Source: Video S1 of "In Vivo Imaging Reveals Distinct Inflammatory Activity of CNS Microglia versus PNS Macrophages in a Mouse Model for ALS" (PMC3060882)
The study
The authors use two-photon microscopy in living, anaesthetised mice to film microglia and axons in the spinal cord, and macrophages and axons in peripheral nerve tissue. They cut single axons with a laser and compare SOD1-G93A (ALS model) mice at different ages with controls.

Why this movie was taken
It is a control recording, from a 90-day-old mouse without the SOD1 mutation, in the lateral column of the exposed lumbar spinal cord. Green is EGFP (CX3CR1 reporter) in microglia, and also in monocytes in blood vessels. Red is EYFP (THY1) in projection neurons and their axons, recoloured for visibility. Rostral is left. One axon near the image centre is cut by a focused laser pulse at 0 min; the lesion is recognised by autofluorescent speckles, marked by an arrow. Each of 53 frames is a maximum intensity projection of a stack, about 2 min apart, from -45 to 60 min (clock printed). Scale bar 20 µm.

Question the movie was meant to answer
What do microglia and axons do before and after a single axon is cut, where, and when?

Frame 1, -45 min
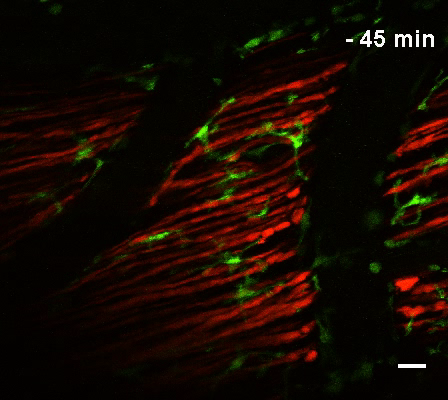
The spinal cord's lateral column is white matter, where long projection axons run roughly rostrocaudally, carrying signals between brain and cord. Here the THY1-EYFP axons form nearly parallel bundles, and CX3CR1-EGFP microglia sit among them. The microglia have small bodies and thin branches that cross or follow the axons, and one cell sends a long process along the vessel-side margin of the bundle. In healthy CNS, such cells keep their bodies in place while their processes extend and retract, sampling the surroundings; damaged cells release ATP, which draws those processes in through purinergic receptors such as P2Y12.

The dark, axon-free bands are probably blood vessels on or in the cord, which hide or displace the fibres, so the axons' abrupt ends there need not be breaks. Rounded, unbranched EGFP cells within the wide band fit monocytes, though perivascular or meningeal macrophages are possible.

The system is at its pre-lesion baseline: microglia are spread through the tract with no cluster around any one axon. Most axons look continuous, but a few are swollen or beaded beside the vessel, perhaps from exposure of the cord or existing local stress. The coming cut asks whether this non-SOD1 tissue mounts a focal response, and how the severed axon's two ends fare. A single frame cannot show motility.

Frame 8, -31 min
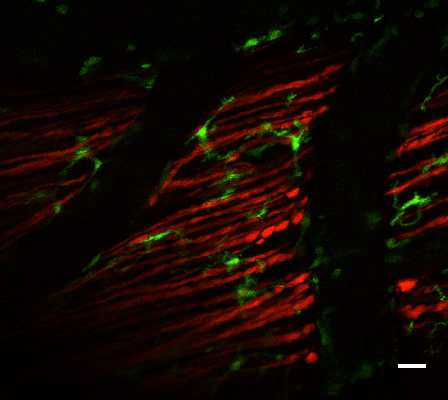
The microglia are surveying the tract at rest: over 14 min their cell bodies hold position while fine processes are remodelled. The cell at the vessel margin keeps its long descending process but reshapes the forked tip. In the rostral bundle a microglial process beside the vessel looks thin for several scans and then thick and branched again by -31 min, but neighbouring cells and axons there dim and brighten with it, so focus explains much of that. The remodelling is probably driven by local actin turnover. It shows no shared direction, so nothing suggests a common damage signal before the cut.

Within the wide axon-free band, most rounded EGFP cells come and go between scans about 2 min apart, which supports circulating or crawling monocytes and a perfused vessel. At least one dim cell near the caudal wall stays put, so it may be an adherent monocyte or a perivascular macrophage.

Most axons keep their course and continuity. The beaded axon by the vessel now looks rounder and more clearly segmented, possibly mild local stress, though a small focal shift could contribute. No microglia gather around it.

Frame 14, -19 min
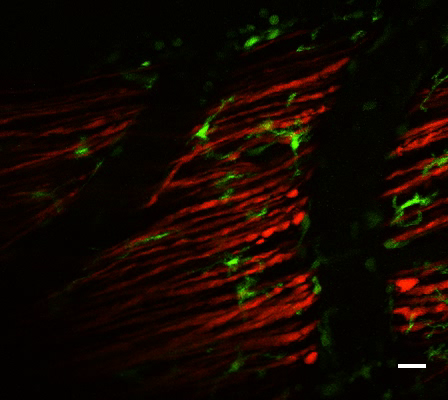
The microglia continue undirected surveillance: over these 12 min their bodies stay in place while individual branches change. The cell at the caudal vessel margin keeps its looped arbor, whereas a process among the axons further along that margin lengthens and thins, then changes shape within a few minutes. With no shared target, local cytoskeletal turnover is the likely driver.

In the wide band, one rounded EGFP cell remains visible from about -27 min and, after barely moving, travels roughly 10-15 µm along the vessel by -19 min. This slow movement suggests a monocyte crawling on endothelium, though perivascular migration is possible. The dimmer cell beside it stays put, while others appear only briefly, as expected for cells carried by blood.

The beaded axon by the vessel neither fragments nor attracts microglia, so its swellings show no clear progression. The sudden fading of rostral microglia and appearance of extra caudal axons at -19 min probably reflect a focal shift, not retraction or growth.

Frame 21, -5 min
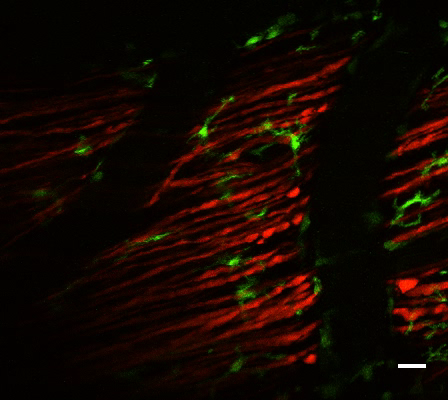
The microglia remain in resting surveillance minutes before the cut, with bodies fixed and branches remodelling independently. The looped cell at the caudal vessel margin keeps its ring but reshapes the branches around it, and a broad process inside the central bundle thins to a narrow arc. Beside the rostral vessel, a branch appears to shorten over several scans, although that whole bundle dims with it, so part of the loss may be focal. A rounded EGFP profile appears next to it, which could be a monocyte arriving or part of the same cell entering the focal range.

In the wide vessel, the rounded cell that had been moving holds still until about -13 min, shifts roughly 5 µm by -9 min and is gone by -7 min. This stop-and-go behaviour fits a monocyte adhering to endothelium, crawling briefly, then probably detaching into flow. Its dim neighbour stays attached throughout.

The axons remain continuous. The beaded fibre still neither fragments nor draws processes, so its swelling alone has not triggered a microglial response here.

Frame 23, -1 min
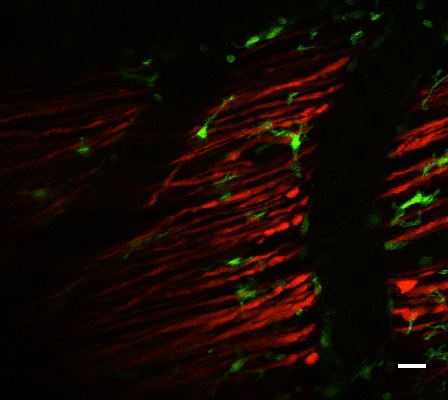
The microglia are still in resting surveillance one minute before the cut, and no autofluorescent lesion speckles are visible yet. The cell at the rostral margin of the wide vessel keeps its body in place while its thin descending process changes into a broader, lacy tip between -3 and -1 min, and the looped cell across the vessel keeps its ring. Neither points toward a shared target, so this is probably continued local remodelling.

Between -3 and -1 min, the long process in the central bundle and the branch with its rounded profile beside the rostral vessel fade together, while several rounded EGFP cells appear in the axon-free bands. The rounded cells are probably monocytes passing or pausing in vessels, but the simultaneous fading fits a small focal shift better than coordinated retraction.

The axons keep their courses, and the beaded fibre has not drawn microglia. Convergence on the cut site after 0 min would therefore stand out against this undirected baseline.

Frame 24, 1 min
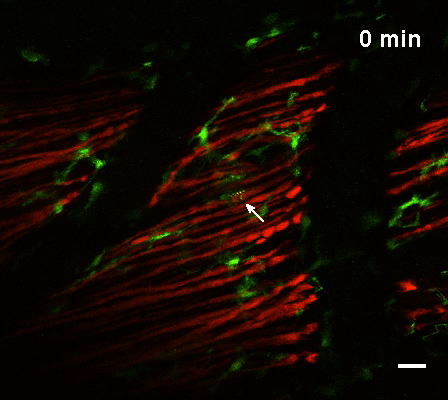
The laser has just cut one axon in the central bundle, and its autofluorescent speckles mark the injury at 0 min on the printed clock. The pulse probably ruptured the axonal membrane and some surrounding tissue, letting calcium in and ATP out, although neither is imaged here. The axon's EYFP drops at once along roughly 25 µm rostral to the speckles, as if cytoplasm has leaked out or the label was damaged by the pulse, though the focus also changes here. A clear gap between two stumps cannot yet be resolved, and neighbouring axons keep their courses, so the damage looks confined to this fibre.

Several microglial processes already lie within about 20 µm of the lesion, but none has clearly turned toward it. In cortex, processes from within about 45 µm converge on similar laser lesions over 20-30 min (PMC7769883), so a lack of convergence this early is expected.

Microglia and axons sharpen together in the rostral bundle while caudal axons fade, which fits a focal shift across the tissue rather than a response to injury. The long process in the central bundle is visible again, supporting the earlier view that it had not retracted.

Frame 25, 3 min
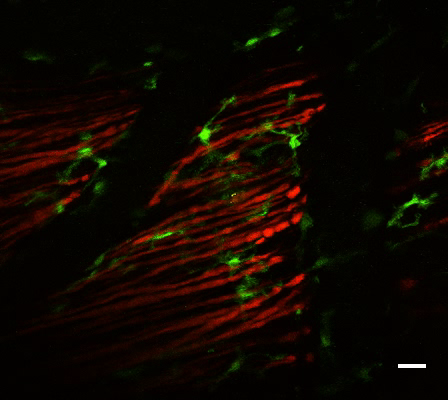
The microglia have not yet mounted a clear directed response about 3 min after the cut. Autofluorescent speckles persist at the lesion as a smaller cluster, but nearby cell bodies hold position and no ring of processes has formed around it. A branched process just caudal to the lesion, within the central bundle, is more distinct. It could be an early reaction, but the arrow partly covered it in the previous frame and its tips do not clearly point at the speckles. ATP is probably already spreading from the wound, with process extension lagging behind.

The severed axon stays faint just rostral to the speckles, so its EYFP loss lasts beyond a single scan, although neither end has a sharp outline yet. Neighbouring fibres keep their courses, so there is no visible spread of damage. Many axons across the wide vessel fade together, which fits a further focal shift rather than degeneration. The looped microglia there stays sharp, probably because it lies at another depth. The dim cell inside the vessel remains attached, unaffected by the cut.

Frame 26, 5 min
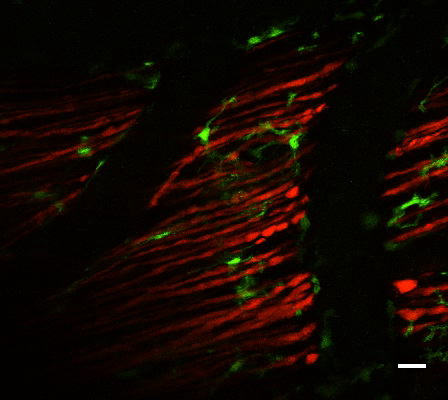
The severed axon is losing its contents on the rostral side. The focus is back near its pre-cut level, yet EYFP along the 10-25 µm next to the wound is still about half its earlier value, while adjacent axons have not dimmed. Leakage or early breakdown of the cut fibre is likely, with some bleaching by the pulse possible. On the caudal side the fibre is, if anything, brighter and thicker.

Microglia near the cut may be starting to react, but no directed convergence is established at 5 min. A few dim speckles remain around a rounded lesion patch, and faint, lacy EGFP signal lies beside it and toward the cell just above. If these are fine processes growing toward ATP from the wound, they should strengthen and close in. The change is still small enough to be focal. The branched process caudal to the lesion stays in place without clearly lengthening toward it, and nearby cell bodies hold position.

Caudal axons across the wide vessel reappear together while the rostral bundle fades, which supports the earlier reading of a focal shift rather than degeneration. A large axonal swelling there was already dimly visible at 3 min, so it is probably not a new response to the distant cut. The beaded fibre is unchanged. The elongated EGFP profile reaching into the vessel is lost, by movement or by the focal shift.

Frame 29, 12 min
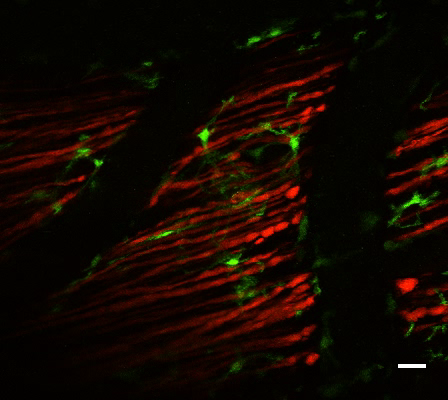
The microglia now seem to be starting a directed response, with processes reaching the cut while their cell bodies stay in place. By 10 min an EGFP signal overlaps the caudal edge of the rounded lesion patch, and by 12 min it resolves into a slender process lying along that edge. The branched process just caudal to the lesion is the likeliest source. The lacy EGFP signal beside the cut persists through every scan and is more extensive by 12 min. The cell on the rostral margin of the wide vessel also responds: its single descending process gives way to a fan of fine branches on the side facing the wound. P2Y12-dependent attraction to leaked ATP would explain this, but is not tested here.

The focus also shifts at 12 min, bringing rostral microglia and axons back together, so part of the gain near the lesion may be optical.

The lesion patch now has a ring-like outline, perhaps swollen axon or damaged myelin. Caudal to it the fibre is swollen and bright, probably the caudal stump, while rostral to it EYFP stays faint, so the two sides of the cut are diverging. Neighbouring axons stay continuous, and the distant looped cell shows no directed response.

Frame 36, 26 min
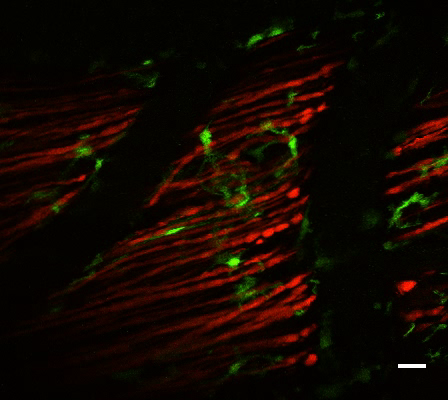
Microglia are now clearly converging on the cut with their processes, and the signal at the wound becomes a cup. The slender process seen at 12 min gives way by 16 min to a curved EGFP rim on the lesion patch's caudal side, which persists through 20-24 min and is thick and bright by 26 min. Surrounding axons stay in comparable focus, so this is unlikely to be optical.

Nearby cells are polarising. The cell beside the rostral vessel loses its branch facing away from the cut while its lacy branches toward the cut become more distinct. The cell on the rostral margin of the wide vessel draws its fan into one thicker, wound-facing process. A strand links the lesion and the cell below it, and an elongated EGFP profile rostral to the cut shifts about 7 µm toward it, perhaps cytoplasm moving into a process. Actin redeployment along an ATP gradient would explain this pattern.

The severed axon now shows a rostral end. From about 16 min a bulb brightens some 34 µm rostral to the wound, in line with the cut fibre, while the stretch between stays faint. The swelling on the caudal side fades by 24-26 min. Such loss on both sides is known as acute axonal degeneration, also seen after laser injury elsewhere in spinal cord (PMC6588497). Neighbouring axons remain continuous, and the distant looped cell only remodels locally.

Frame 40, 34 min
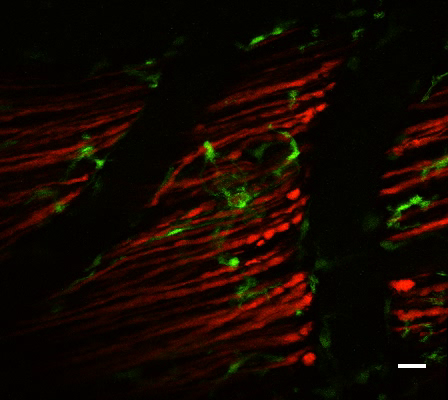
Microglial processes are moving from touching the wound to surrounding it. At 26 min their EGFP signal formed a thick cup on the lesion's caudal side. Through 28-32 min it stays at the wound as its outline changes, and by 34 min EGFP outlines most of the patch, with lacy branches still feeding in from the cell beside the rostral vessel. Repeated tip extension toward leaked ATP probably drives this, and the enclosure may help isolate debris, but engulfment is not shown.

Two responders now also bring their bodies closer. The cell beside the rostral vessel and the one on the rostral margin of the wide vessel have each advanced about 6-8 µm woundward since 26 min, mostly in the last scan, while adjacent axons stay put. A focal shift in that scan may exaggerate the step, and cytoplasm flowing into a leading process could look similar. The elongated EGFP profile rostral to the cut has nearly stopped.

The severed axon is now visibly interrupted: EYFP between its rostral bulb and the wound is down to a small fraction of its pre-cut level, and the caudal segment is dimmer too. Neighbouring axons stay continuous, the beaded fibre attracts no cluster, and the distant looped cell still does not reorient.

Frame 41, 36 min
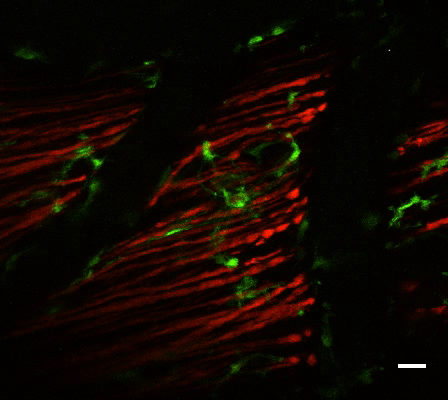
The microglia hold the wound enclosed over these 2 min rather than visibly advancing. The EGFP rim still surrounds most of the lesion patch, thickest on its caudal side, and lacy branches still run toward it from the cell beside the rostral vessel. This outline survives another change of focus, so the enclosure noted at 34 min is unlikely to be purely optical. The process tips have probably reached the wound and are now remodelling in place, perhaps sustained by remaining ATP or by contact with debris; uptake is not shown.

The two cells whose bodies had stepped toward the wound keep their new positions despite the refocus, so their displacement at 34 min was probably real. The severed axon's rostral bulb and the empty stretch beside it also persist, although the bulb is dimmer at this focus.

Caudal axons across the wide vessel, including the large swelling, fade together while the looped microglia stays sharp, fitting a focal shift rather than degeneration. EGFP profiles newly visible along the rostral vessel could be monocytes or cells entering focus. The dim cell in the wide vessel remains attached.

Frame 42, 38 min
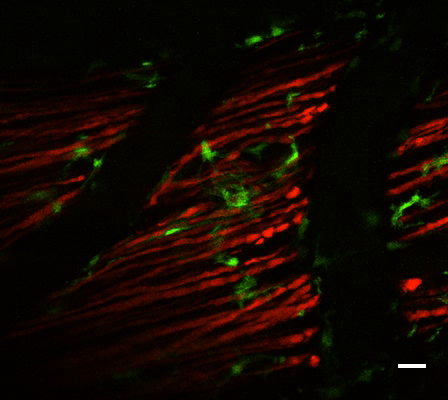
The microglia keep the wound enclosed at 38 min, and their processes may still be adding to the cluster. EGFP remains brightest around the lesion patch, especially caudally, while the lacy signal between the patch and the cell beside the rostral vessel looks broader and more diffuse. That would fit fine tips still branching toward residual ATP or debris, but the focus changes again here, so growth over these 2 min is not established.

The cell body beside the rostral vessel and the elongated profile rostral to the cut both hold position. The body on the rostral margin of the wide vessel edges about 2 µm further toward the wound, close to the limit of what these scans can show, so it may still be following its own leading process.

Caudal axons and their large swelling return together, confirming that they had not degenerated. The severed axon differs: with focus restored, its rostral bulb is bright again, but the stretch between bulb and wound stays empty. The beaded fibre still attracts no cluster, and the looped microglia near the returning axons only reshapes its branches locally.

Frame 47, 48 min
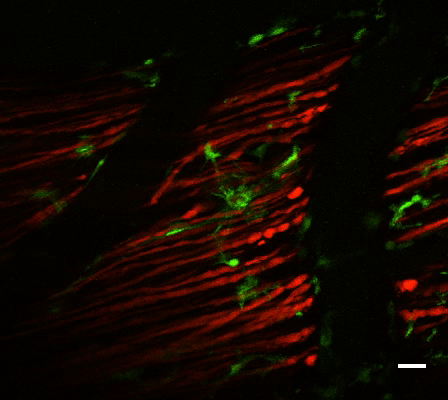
The microglia keep the wound enclosed, and the response shifts from closing in to consolidating contact. Over these 10 min the diffuse EGFP signal around the lesion patch sharpens into a compact ring with spoke-like processes radiating from it, while lacy branches still link it to the cell beside the rostral vessel. The cell below the lesion holds its body in place, and the strand running from it toward the wound is thinner and more distinct by 48 min. The spokes are probably processes from several cells, held there by residual ATP or contact with debris; uptake is still not shown.

The cell on the rostral margin of the wide vessel changes from a curved to a straight, wound-pointing form. Its far end shortens while its wound-facing part thickens, and its bulk creeps a further 2 µm or so. It is the same cell that sent a long process along the vessel margin before the cut, so a resident neighbour is redeploying itself.

The severed axon's rostral bulb holds its place about 34 µm from the wound beside an empty stretch, and its caudal segment keeps dimming. The distant looped cell barely changes. Neighbouring axons remain continuous and the beaded fibre stays intact, so no secondary axonal damage is visible.

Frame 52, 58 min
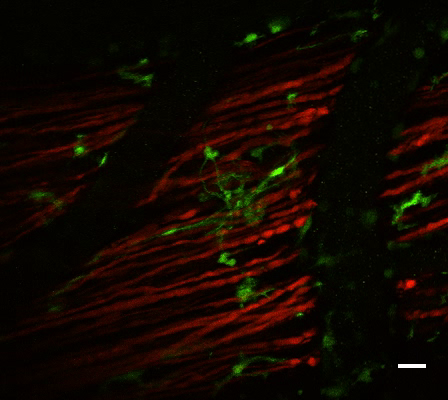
The microglia keep their contact at the wound, and the processes supplying it are now clearer. Through 56 min the compact cluster persists, with its spokes reshaping only slightly. At 58 min the ring gives way to a branched network: the cell beside the rostral vessel sends arching processes to the lesion, and the spindle-shaped cell about 35 µm caudal points a long process at it. This spindle is the cell that began on the rostral margin of the wide vessel; its bulk creeps woundward until 56 min and lies about 8 µm further on at 58 min. The wound is thus served by several resident cells whose bodies remain outside it, though two have moved closer, probably through P2Y12-guided extension followed by a shift of the body.

The change at 58 min is too abrupt and widespread to be purely biological. Axonal swellings dim and background rises within the same scan, so altered focus or detection probably revealed existing processes, and loss of the ring need not mean withdrawal. The rounded EGFP cells newly visible in the wide vessel may be monocytes, but are not evidence of recruitment.

The rostral bulb of the cut axon dims with its neighbours but keeps its place, still separated from the wound by an empty stretch. The distant looped cell does not reorient, and neighbouring axons show no clear breaks.

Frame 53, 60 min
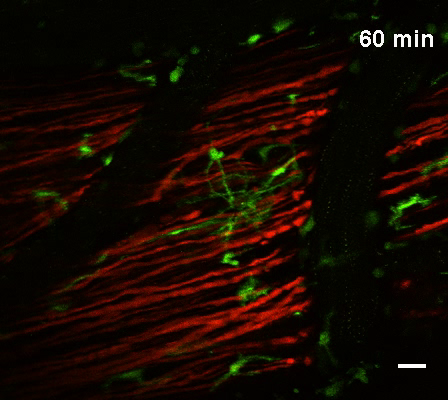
The microglia end the hour still focused on the wound, joined to it by processes from several cells. The branched network seen at 58 min persists at 60 min although axonal signal has recovered, so it was not just a one-scan detection artefact. The cell beside the rostral vessel now sends a straighter, distinct process into the cluster, and the strand toward the cell below is stronger. The caudal spindle-shaped cell keeps its wound-facing branches, though its long process is fainter. Focus still differs, as the large swelling across the wide vessel dims, so these changes do not prove new growth or withdrawal.

Process contact began around 10-12 min, enclosed much of the lesion by about 34 min and has lasted since. Two bodies followed: the main mass of the cell beside the rostral vessel ends about 15-20 µm nearer the wound, and that of the spindle about 20 µm nearer, while the cell below the lesion stayed in place. Persistent ATP or contact with debris probably sustains this; uptake is not shown.

The severed axon ends with a blunt bulb about 34 µm rostral to the wound and an empty stretch beside it, whereas its caudal end is lost among dim fibres. Neighbouring axons, including the beaded fibre, remain continuous. Rounded EGFP cells in the rostral vessel are probably monocytes, with no visible entry into the tract.

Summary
In this white matter, resident CX3CR1-EGFP microglia patrol with mobile processes and redirect them when a neighbouring axon ruptures. From -45 to -1 min their branches extended and retracted without a shared direction, while cell bodies stayed in place. After the cut at 0 min, directed contact was clear only from about 10-12 min. Processes formed a cup by 26 min, enclosed most of the lesion by 34-36 min and remained as a branched network at 60 min. ATP sensed through P2Y12 is the probable cue: in cortex, P2Y12 is needed for convergence on laser lesions (PMC7769883), but it was not tested here.

Two resident cells then moved their main mass 15-20 µm or so nearer the wound: the one beside the rostral vessel and the one on the rostral margin of the wide vessel. A microglia across the wide vessel did not reorient. The severed axon lost EYFP next to the cut within minutes and formed a bulb about 34 µm rostral to it, while uncut axons stayed largely continuous. Monocytes did not visibly enter the tract.

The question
The movie answers clearly for microglia and, for axons, best on the rostral side. The -45 to -1 min frames show undirected surveillance throughout the tract. The 12, 26, 36 and 60 min frames show process contact, cup formation, enclosure and sustained clustering at the cut, drawn from cells whose bodies began within about 60 µm. Axons kept their courses before the cut, and neighbours showed no clear spreading damage afterwards. In the cut axon, EYFP 10-25 µm rostral to the wound halved by 5 min and was almost gone by about 36 min, while a bulb brightened from about 16 min. The caudal side swelled over 5-16 min and then faded, but lies among other fibres and is less certain. Focal shifts limit exact timing, and one animal without a sham pulse cannot separate axonal injury from local laser damage.

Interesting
1. Two nearby microglia shift their main cell mass about 20 µm woundward by 60 min, while adjacent axons barely move. They may commit their bodies once processes make contact, because most of the shift comes after 26 min. Fairly sure of the displacement, which survives opposite focus changes; less sure of its speed, since the largest steps coincide with refocusing, and cytoplasm flowing into a process could look similar. A nuclear label, registered 3D tracking and P2Y12 blockade would test this.

2. The cut axon's rostral end becomes a bulb that stays in place instead of creeping away, as if the fibre next to the wound broke down and the remaining end sealed about 34 µm back. This fits acute axonal degeneration, which runs in both directions after laser injury elsewhere in spinal cord (PMC6588497). Fairly confident of bulb and gap; less of the mechanism, because the pulse may have bleached EYFP and EGFP processes crowd the site. Sparse labelling, 3D tracing and a calcium sensor would settle it.

3. The beaded axon by the wide vessel stayed beaded throughout and drew no microglia before the cut, so swelling without rupture may not release enough attractant. Moderately sure of the observation, less of the cause. ATP and calcium sensors, with local ATP release beside a beaded axon, would test it.

